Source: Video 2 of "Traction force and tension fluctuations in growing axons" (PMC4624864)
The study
The authors culture dorsal root ganglion (DRG) neurons from newborn (P0-P1) rats on soft, laminin-coated polyacrylamide gels containing fluorescent beads. Bead displacements are used to calculate the traction stresses that growth cones exert on the gel, and the authors study how these stresses are arranged and change over time.

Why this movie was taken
It is a check on the tracking method. One axon and its growth cone are labelled by actin-GFP transfection; no drug treatment is mentioned. The colours (blue to red) appear to be a false-colour scale of the actin-GFP signal, low to high, but no colour key is given. Magenta crosses mark the growth cone position calculated from the traction stress map (the centre of the convex hull around the regions of stress above a noise threshold), not from the fluorescence; earlier crosses stay on screen. Single panel, field 44 by 44 µm. No clock is printed and the frame interval is not stated for this movie; similar recordings in the paper used 1-5 min.

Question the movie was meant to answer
How does the position calculated from traction stress compare with where the labelled growth cone is seen over time?

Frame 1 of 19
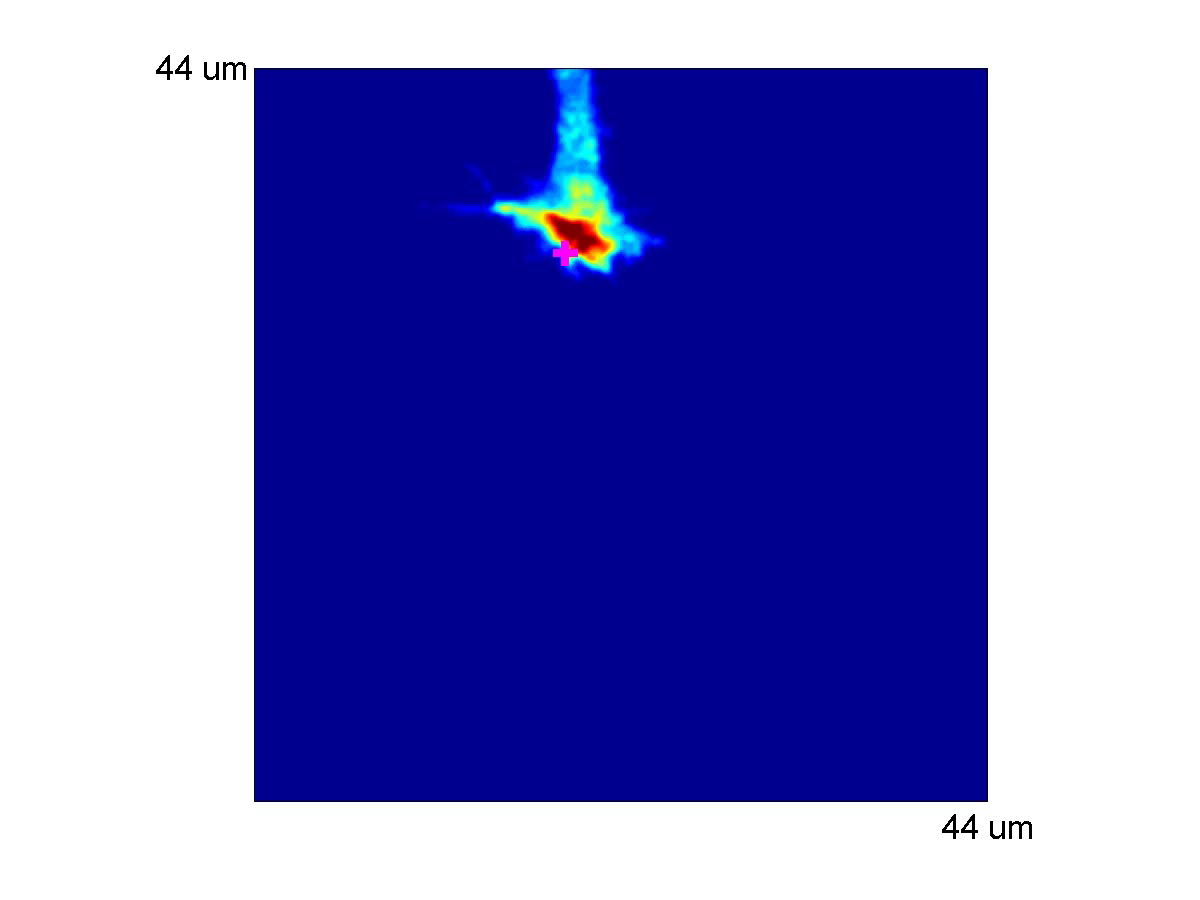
A sensory axon from a newborn rat DRG ends here in its growth cone, the motile tip that steers and extends it. In growth cones generally, actin polymerises at the leading edge while myosin II pulls the network rearward; where adhesions (here to laminin, probably through integrins) couple that flow to the substrate, the soft gel is dragged backward and the beads record it. Traction therefore reports where the actin machinery is engaged with the gel, whereas actin-GFP reports where actin is abundant, and the two need not coincide. The movie tests whether the centre of the stressed regions follows the labelled growth cone.

At the start, the growth cone is spread and apparently attached: the roughly 2.5 µm wide axon shaft flares into a cone about 10 µm across, with thin filopodia reaching out to both sides, the longest on one flank. Actin-GFP is strongest in the cone's centre, though a thicker region would also hold more label, so this need not mean denser filaments. The traction-derived position lies at the distal margin of this core, within about 1.5 µm of it and ahead of the shaft, as expected if pulling sites lie toward the periphery. One frame cannot show whether the cone is advancing; open gel lies ahead.

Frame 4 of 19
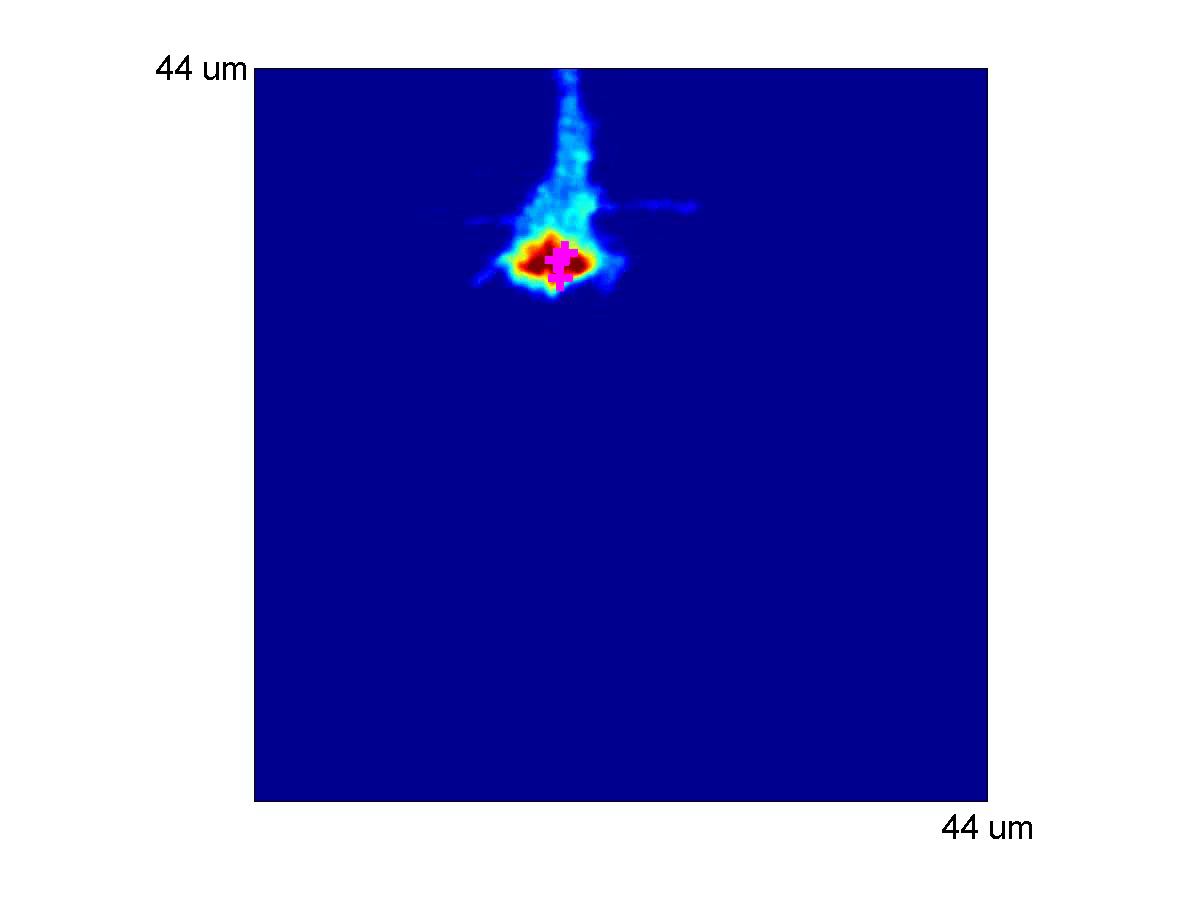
The growth cone probes sideways and forward, then gathers into a compact cone and makes a modest net advance. It first put out a thick, hooked protrusion on one flank and a blunt distal lobe. The flank protrusion is now gone, while most of the distal gain was kept: the tip and the actin-rich core both sit about 1.5 µm farther from the shaft. Probably the lateral protrusion lost or never made firm adhesions and was pulled in by retrograde flow and myosin II, while better-anchored distal sites let the core move up. Behind it, the neck has dimmed, and a filopodium there lengthened to about 6 µm without moving forward with the core.

The newest traction-derived position lies about 1 µm farther distally, still at the core's leading margin, and the one made during the flank protrusion shifted toward it by only about half a micrometre. That suggests few sites above the stress threshold out on the protrusion; because this centre marks where stressed regions lie, it says nothing about how strong or how balanced the pulls were. The shaft's temporary brightening probably reflects per-frame intensity scaling, not actin gain.

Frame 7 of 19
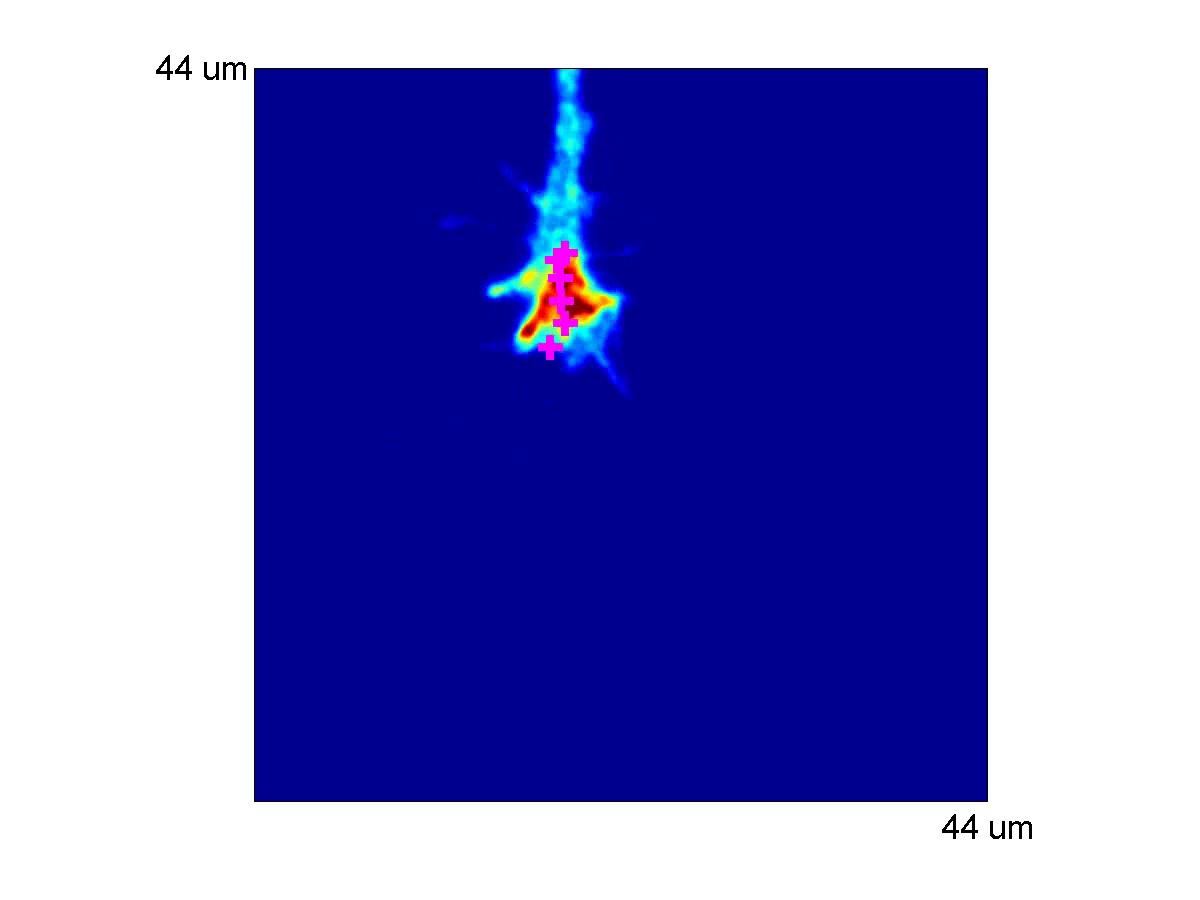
The growth cone is now clearly advancing, and the axon is lengthening behind it. The leading margin has moved about 4 µm farther from the shaft and the actin-rich core about 2.5 µm, while the flared neck has narrowed from roughly 5 to 3 µm, probably becoming new shaft as it consolidates. The long neck filopodium has withdrawn.

The cone advanced while reorganising its actin: the bright core swung to one flank, which extended a filopodium more than 13 µm long, then spread into several arms once that filopodium was no longer visible. This resembles exploratory protrusion followed by retraction and redistribution of actin.

The traction-derived position moved distally in even steps of about 1.4 µm and now lies between the distal lobes, ahead of the core. It did not move sideways while the core was swung out, but shifted about 1 µm toward that flank in the last step, when the core had already come back. Stressed sites may have persisted or newly formed on that flank after its bright actin left; averaging of positions over several frames would also blur the timing.

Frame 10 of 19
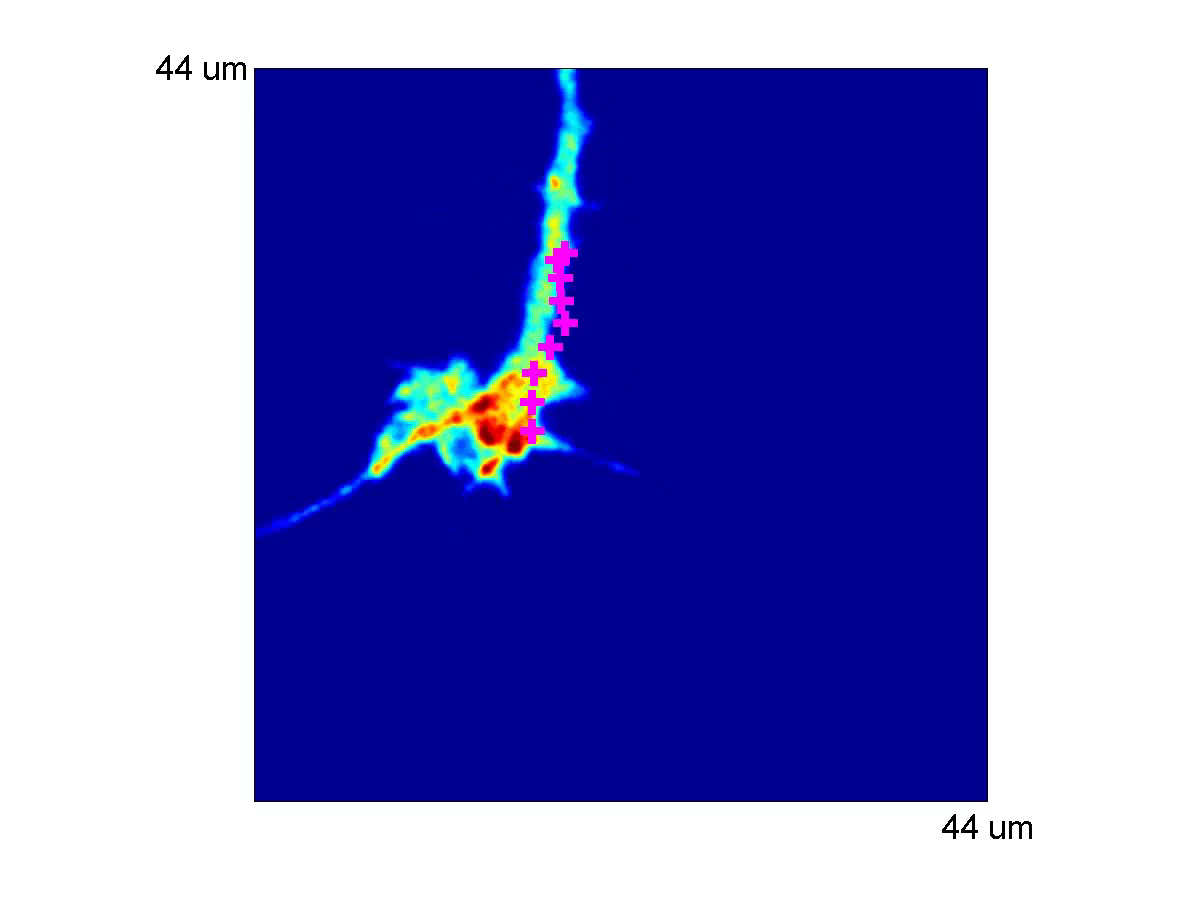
The growth cone swings toward one flank as it advances, building a broad lobe there. A new filopodium appeared first on that flank; thin veils then filled the space beside it, alongside a pointed distal lobe, and actin-rich material moved into the base. This order matches protrusion followed by engorgement in other growth cones, where microtubules and organelles enter the new lobe (not labelled here). The core has moved nearly 8 µm distally and 4 µm sideways, the flank now reaches about 10 µm from the shaft line, and its filopodium runs out of the field. Whether this becomes a lasting turn depends on whether the lobe holds.

Behind it, the neck has narrowed to about 2 µm and shifted nearly 1 µm toward the lobe, so its earlier tracked positions now lie at or beyond its edge. Probably the cone is pulling the weakly attached shaft taut while the neck consolidates.

The traction-derived position advanced about 5 µm. It moved about 1 µm toward the flank as the new filopodium extended, then no farther sideways as the lobe filled, and now sits at the cone's opposite margin, about 2 µm from the core. Perhaps the filopodium pulled early and the lobe's own adhesions do not yet exceed the noise threshold; averaging over several frames could also start the shift early and flatten it.

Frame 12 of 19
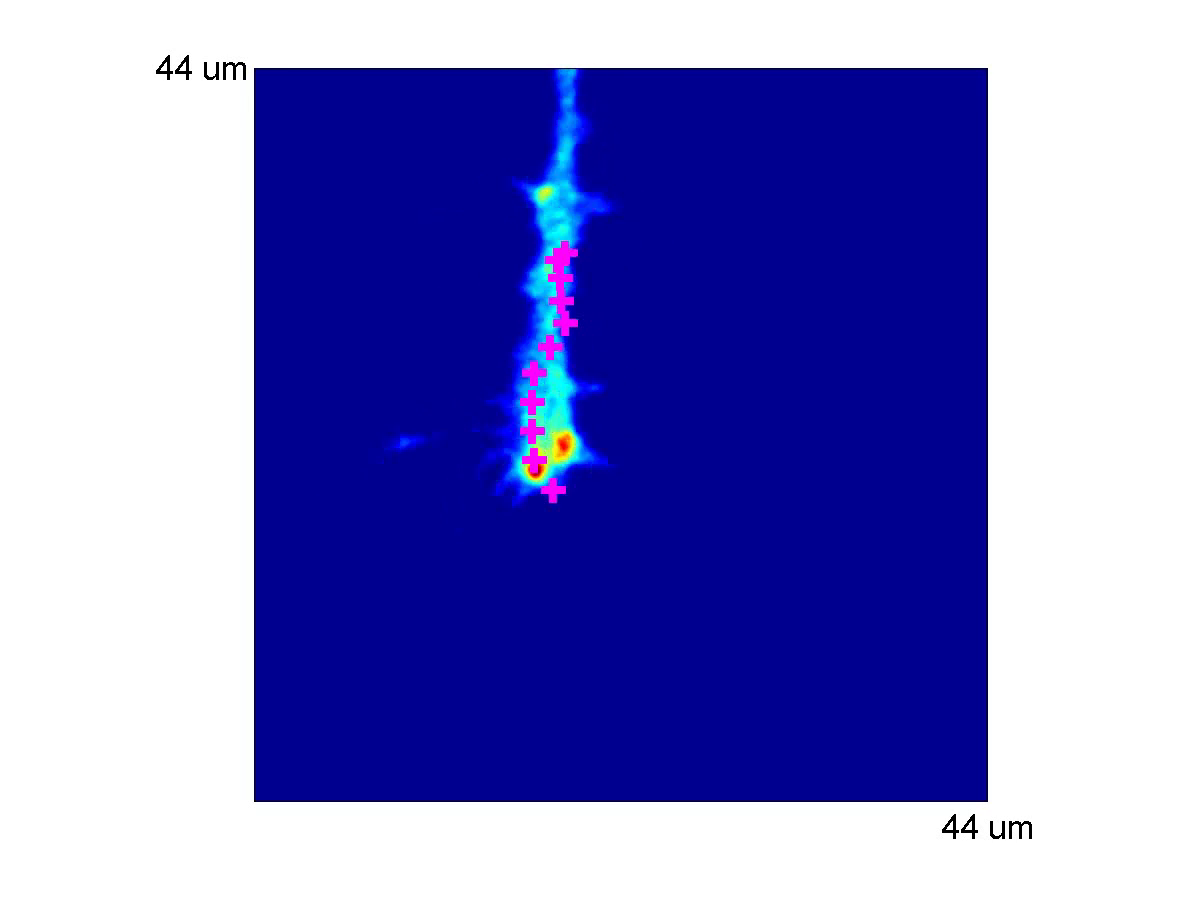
The growth cone abandons the side lobe and collapses to a narrow tip. It first lost the broad veil and spread arms to both sides around two actin-rich masses, then withdrew most of both arms. Two small actin-rich spots now sit about 2 µm apart at a nearly stalled tip, which is no farther out than before the collapse. Fine threads remain on the abandoned flank, with a faint patch along the former arm's course, about 9 µm from the shaft; these are probably retraction fibres, left where adhesions outlasted the withdrawing margin. Myosin II contraction overcoming weak attachment would fit, but loss of protrusive polymerisation could do the same (both routes are known in growth cones, PMC4493769).

The neck has widened to about 3 µm near the tip and shifted back under the earlier tracked positions, consistent with release of the sideways pull.

The traction-derived position kept advancing, by about 3.5 µm in two even steps, the second also about 1 µm away from the abandoned lobe, and now lies at the very edge of the labelled tip. Faint filopodia there may be pulling, but smoothing of the track remains possible.

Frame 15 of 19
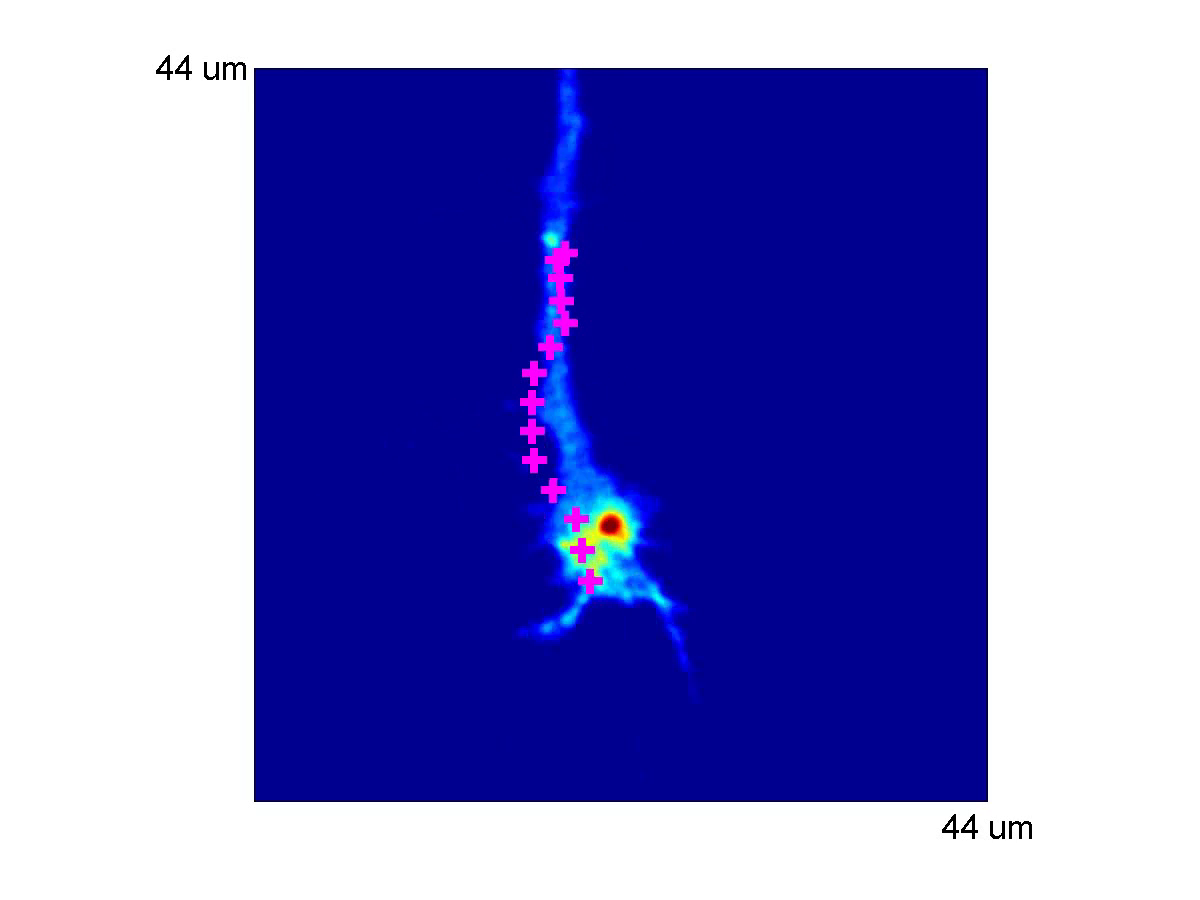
The growth cone recovers from its collapse and turns away from the lobe it abandoned. It first spread a small veil on the opposite flank; the cone and its brightest actin then jumped diagonally toward that side, the actin by about 4 µm, with one thin filopodium ahead. Only afterwards did the cone re-expand, into a front about 6 µm wide with two filopodia roughly 5 and 7 µm long, carrying the leading margin about 7 µm distally overall, while the brightest actin stayed within 1 µm as a compact spot. Probably new adhesions on the new flank held, so contraction could haul the cone across. The threads on the abandoned side are now almost too faint to see, but the shaft dimmed with them, so display scaling may explain this as well as release.

The neck narrowed to about 2 µm and bowed toward the new heading, leaving earlier tracked positions up to 2.5 µm off its midline. This suggests tension on a loosely attached shaft.

The traction-derived position stepped evenly, 1.8-1.9 µm distally each time, through the cone's stall and jump, and made most of its sideways shift before the jump. It lay about 1.2 µm outside the labelled cone until re-expansion enclosed it. Dim filopodia could have been pulling there, but the evenness and the early shift strengthen the case for smoothing over neighbouring frames.

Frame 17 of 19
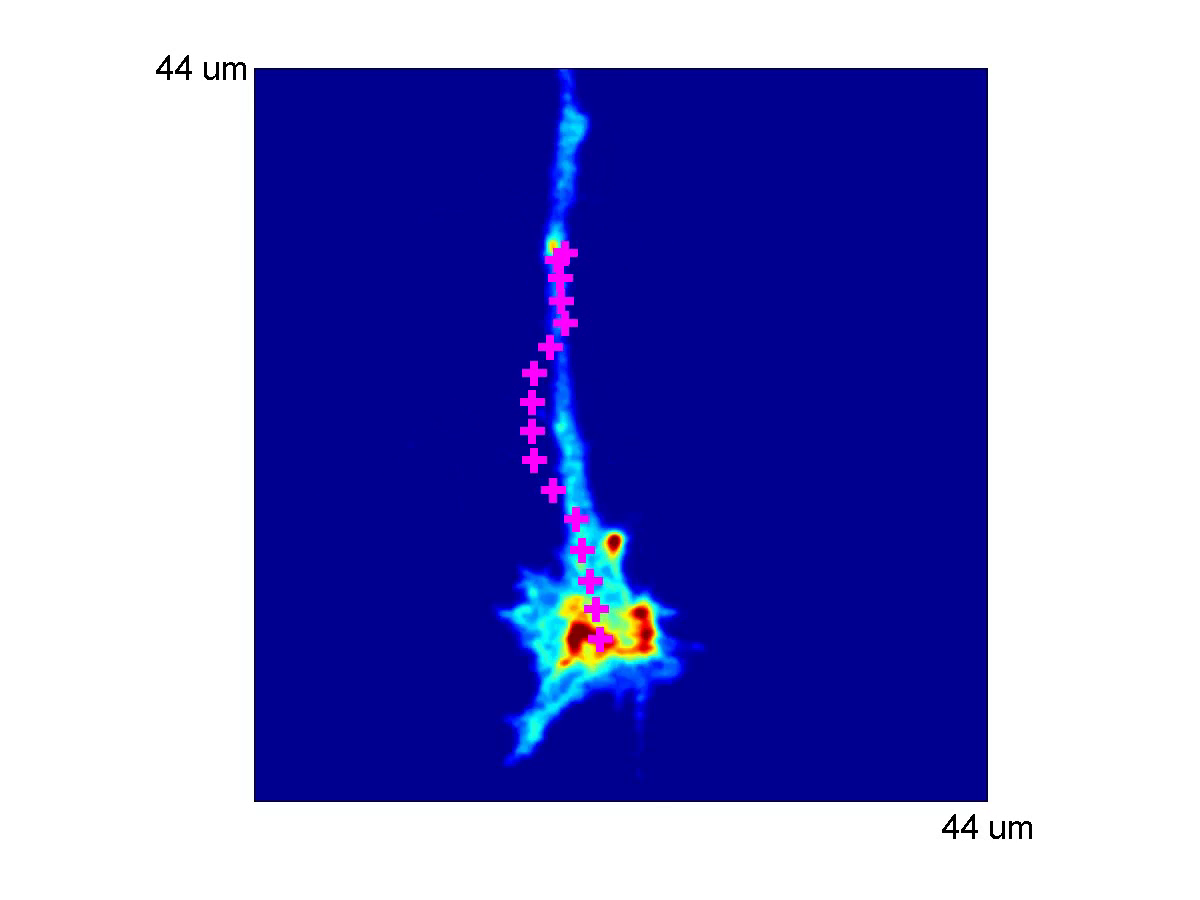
The growth cone rebuilds a broad front and surges forward. It first filled the gap between its filopodia with a veil. The cone body and its main actin then moved about 5 µm distally in one step, giving a cone nearly 10 µm wide with a thick new forward protrusion. Veil first, actin-rich body second fits protrusion followed by engorgement. Actin-GFP now forms two masses joined by a band around a dimmer centre; these may be contracting actin arcs, though ruffled, thicker cytoplasm would look similar.

The compact spot barely moved (about 1 µm) and is now left at the neck's edge, so it was probably a local actin accumulation, perhaps held by an adhesion. On the flank abandoned earlier, an actin strand about 3 µm long was briefly visible again where the old side arm had been, about 9 µm from the shaft; part of that arm therefore probably stayed on the gel, and its flicker reflects faintness or display scaling. Distal to the bend, the neck thinned from about 2 to 1.5 µm, consistent with pull from the cone and consolidation.

The traction-derived position, still stepping about 1.8 µm, now lies between the actin masses, mid-cone. Agreement is good because the cone caught up; its even pace through this surge again suggests smoothing.

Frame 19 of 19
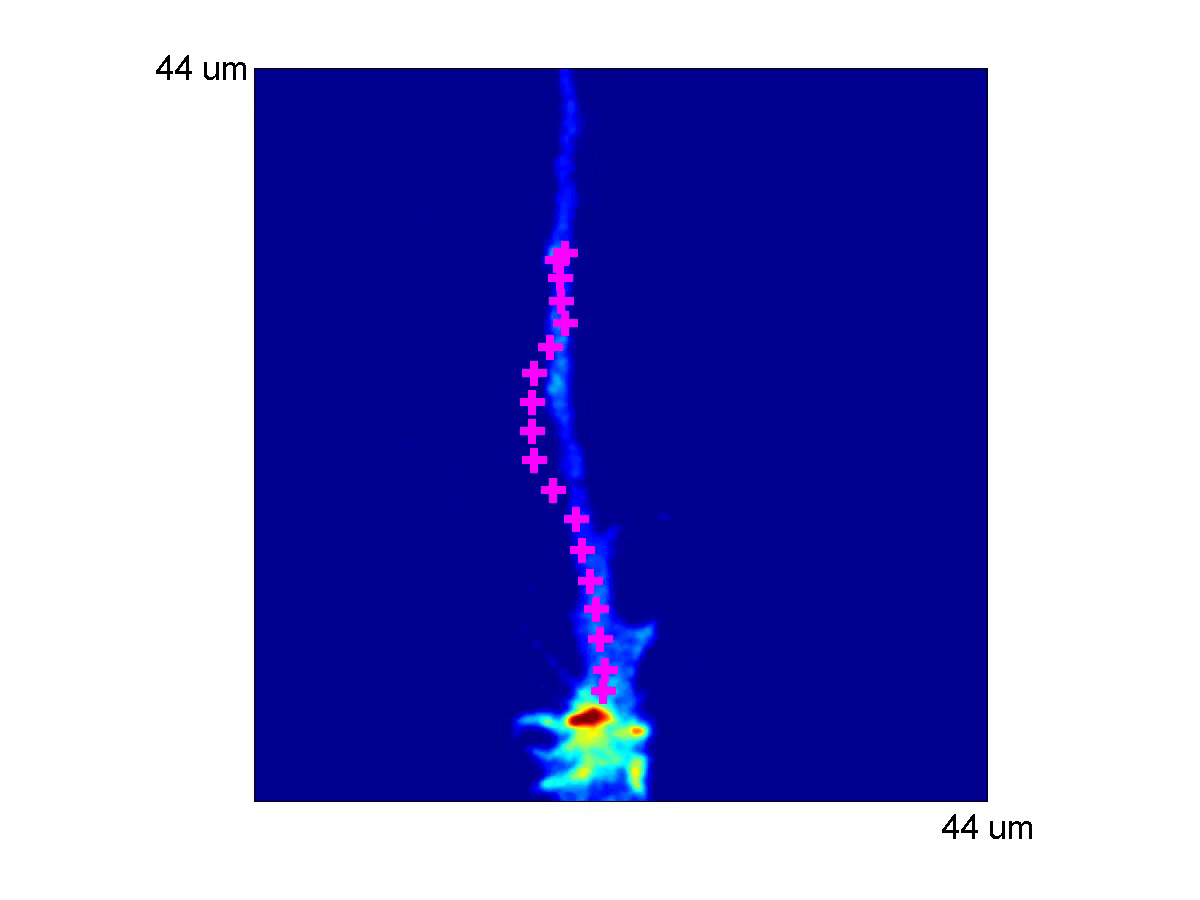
The growth cone keeps advancing by replacing its protrusions. It withdrew the oblique forward protrusion and put out a forked one straighter ahead; the body then followed, with its central bright actin about 3 µm farther distally after the last step. A broad, many-fingered front now runs out of the field.

Where the cone stood, it narrowed into neck, and the flank actin mass and compact neck spot gave way to dim spurs near their old positions. A fine thread trails from the opposite flank. Probably adhesions there outlasted the withdrawing margin; that the neck spot stayed in place before fading supports its being a local, perhaps anchored, accumulation. The strand left by the long-abandoned side arm showed once more in the same place before the last frame, as expected of an adherent remnant.

The traction-derived position slowed to about 1.3 µm and now trails the bright mass by nearly 2 µm. Stress beyond the field may be missing from the hull, but its first steps were also short, as smoothing near the ends of a track can produce. Overall, it follows the roughly 26 µm course well. Its sideways path matches the labelled cone's centre averaged over about five frames to within some 0.3 µm, so it carries the slow swings but not the brief probing, stalls and surges.

